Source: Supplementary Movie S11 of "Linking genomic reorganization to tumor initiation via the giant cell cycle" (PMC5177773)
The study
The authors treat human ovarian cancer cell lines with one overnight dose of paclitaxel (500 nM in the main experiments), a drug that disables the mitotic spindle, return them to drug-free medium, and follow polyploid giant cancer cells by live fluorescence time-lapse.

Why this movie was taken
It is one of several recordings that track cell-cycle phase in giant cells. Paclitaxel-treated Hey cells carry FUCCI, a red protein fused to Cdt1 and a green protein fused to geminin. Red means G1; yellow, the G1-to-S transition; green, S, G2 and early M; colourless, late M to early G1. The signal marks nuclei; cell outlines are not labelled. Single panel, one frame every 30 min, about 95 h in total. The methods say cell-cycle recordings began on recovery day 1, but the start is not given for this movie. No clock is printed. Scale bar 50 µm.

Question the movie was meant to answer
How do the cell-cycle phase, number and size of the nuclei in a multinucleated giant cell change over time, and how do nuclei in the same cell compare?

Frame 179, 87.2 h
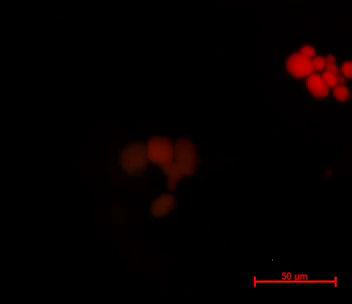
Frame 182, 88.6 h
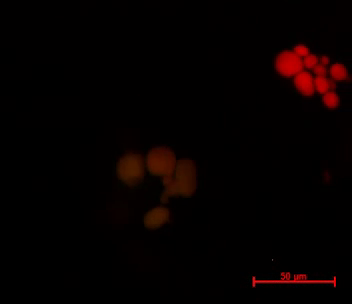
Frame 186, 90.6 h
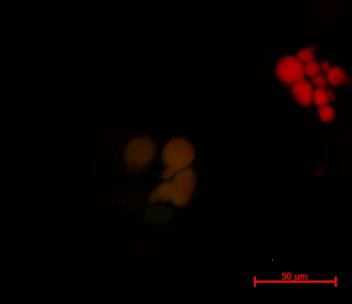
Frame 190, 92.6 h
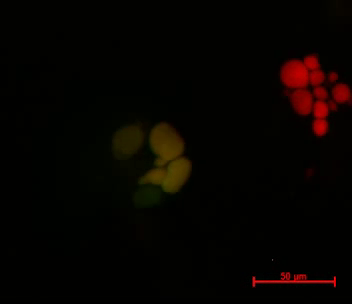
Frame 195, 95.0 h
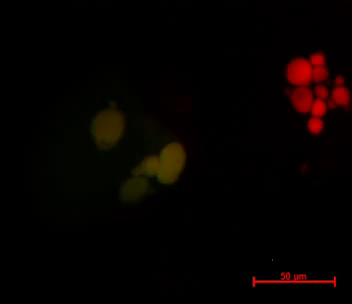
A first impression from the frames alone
One nucleus of a multinucleated cell empties abruptly while geminin spreads through the shared cytoplasm. Seen: the central nucleus, the largest at about 25 µm, goes from strong mixed Cdt1/geminin to a faint trace in one 30-minute interval. A geminin haze spreads around the remaining nuclei, which keep their boundaries, and the leftmost nucleus gains Cdt1 in the same interval. Known: nuclear envelopes can rupture in interphase and release soluble nuclear proteins. Inference: a single nucleus ruptured and its sisters re-imported some of the released reporter. That would let one failing nucleus alter the apparent phase of the others. A weak haze already at 92.6 h, when the field background also looks slightly raised, and movement out of focus are the main cautions.

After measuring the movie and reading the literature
A nucleus empties and its sisters gain marker
In two giant cancer cells with several nuclei, one nucleus suddenly lost a red cell-cycle marker while sister nuclei gained it, so marker colour alone may mislead about which phase each nucleus is in.

What could not be tested comes first: no envelope marker, import reporter or focal stack exists, so rupture and repair are inferred, and the movie ends on the frame of the event.

The giant cell in Movie S11 holds several nuclei in one cytoplasm. Between frames 194 and 195 its largest nucleus loses nearly all of both reporters: red 70.0k to 3.7k, green 54.5k to 3.3k. The first reader was right about the event, but frames 193 and 194 are alike.

Emptying or defocus? Red rose sharply in two of three sisters, from 19.1k to 44.2k and 6.4k to 13.9k; the third depends on segmentation. Whole-cell red fell only 3-8%, by region used. Green took another route: sisters barely changed, and weak green outside nuclei rose from 15.9k to 53.0k without far-field rise. A neighbouring cell kept its brightness and sharpness. Defocus cannot hand one nucleus's red to another.

Eight selected steps in this cell all keep whole-cell red within 8%. One, 184-185, comes with blurred edges and may be defocus. Dimmed nuclei later refill. In Movie S12 one cell shows three swaps with total red within 3%, the clearest at frames 30-32, while the adjacent cell stays at 168-171k; the dim nucleus keeps its outline and inner spots. There too only red is gained: green fell in both nuclei at 30-31. In all, two of five well-framed multinucleated FUCCI cells show it. The S10 cell and H2B movie S3B do not, but S10 is saturated and S3B has a shorter interval.

The best reading is that one nucleus loses its barrier, most likely by envelope rupture, and that sisters import the released Cdt1 reporter. Geminin transfer is not shown, so the original interpretation is only partly supported.

Interphase rupture is well known, and taxanes are said to weaken nuclei (abstracts). The nearest opened paper, PMC9957731, saw one nucleus of a FUCCI giant cell momentarily lose red and recover, and read it as dis-synchrony. The sister gain with total red nearly kept is what remains new. The source text and Figure 3 do not mention it; Figure 4B was not opened.

The S11 legend uses colour differences as a sign of asynchronous replication. That inference is weakened in this cell: a nucleus that lost red at frame 186 refilled mainly with green. It is not overturned: another nucleus lost red gradually over frames 189-192, which exchange does not explain, and S12 ratios changed little. An envelope-rupture marker with PCNA foci would decide.

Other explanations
1. Nucleus out of focus (about 7%). For: thick moving cell, AxioVision recording, and at 184-185 the dimmed left nucleus has wider green edges (5.0, 5.0, 5.5 -> 10.75, 9.0, 4.75 px); the 166 dim nuclei are also soft-edged. Against: defocus of one nucleus cannot raise red in sisters with total red kept; neighbour focus unchanged; S12 nuclei swap in place with inner detail sharp.
2. Display scaling or codec artefact (about 3%). For: two whole-field steps, block artefacts, raised background in 188-193. Against: opposite changes within one frame while a neighbour is constant.
3. Independent cell-cycle changes as the cause of the sudden steps (under 3%). Against: both colours go in 30 min without mitosis; the left nucleus turns from green towards yellow by gaining red as another empties. Slow colour drift is a separate matter and may be real cycle change.
4. Death or mitotic envelope breakdown of that nucleus (about 5%). A terminal frame cannot exclude it; earlier dimmed nuclei refilled and sisters keep boundaries.
5. Import or pore failure in one nucleus without rupture (about 12%): not separable here; abruptness favours rupture.

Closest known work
Nearest, opened: PMC9957731, FUCCI time-lapse of giant cancer cells in organoids: 'one individual nucleus momentarily lost its red fluorescence and then recovered', read as temporary dis-synchrony in endo-G1. Same: single-nucleus red loss and recovery in a multinucleated giant cell. Left as new: simultaneous red gain by sisters with whole-cell red nearly kept, and so a leak rather than cycle explanation. I read passages, not its movie or Figure 4.
Opened: PMC8035210, reporters accumulate unevenly across nuclei of multinucleated cells; no swap in passages read. PMC12863304, paclitaxel disrupts lamina and deforms interphase nuclei; no reporter transfer in passages read.
Not opened, abstract or opening only: PMC8765745, PMC11786023 (taxanes break malleable nuclei), PMC11445188, PMC13761373, PMC8657813 (transient or repeated rupture). Rupture itself is ordinary.

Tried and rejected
Focus loss, by neighbour sharpness and whole-cell sums: rejected as main cause, kept as possible for 184-185. Edge widths of dimmed nuclei: mixed; the 184-185 case favours defocus, others noisy. Matched-nucleus detector: 13 flags in 920 pairs in S11, 3 in 1486 in S12, 1 in 978 in S10 (the single round body of frames 1-2), 2 in 2128 in H2B (cells separate from the giant cell; one is near a cell seen in metaphase at frame 133 and as two daughters at 144). It flags the sisters at 194-195 but misses the emptied nucleus, and its three S12 flags (frames 6-9) fall where the whole field also changes brightness, so it is not a rate and gives no independent S12 count; S12 rests on frames 25-32. The claim for frames 193-194 was dropped. Geminin passing to sisters was dropped. Against a strong colour claim: in S11 the left nucleus loses red gradually in 189-192 (36->22) as green rises or varies, which exchange does not explain; in S12 the green/red ratio changes only modestly in the swap (about 0.36->0.34 upper, 0.34->0.28 lower).

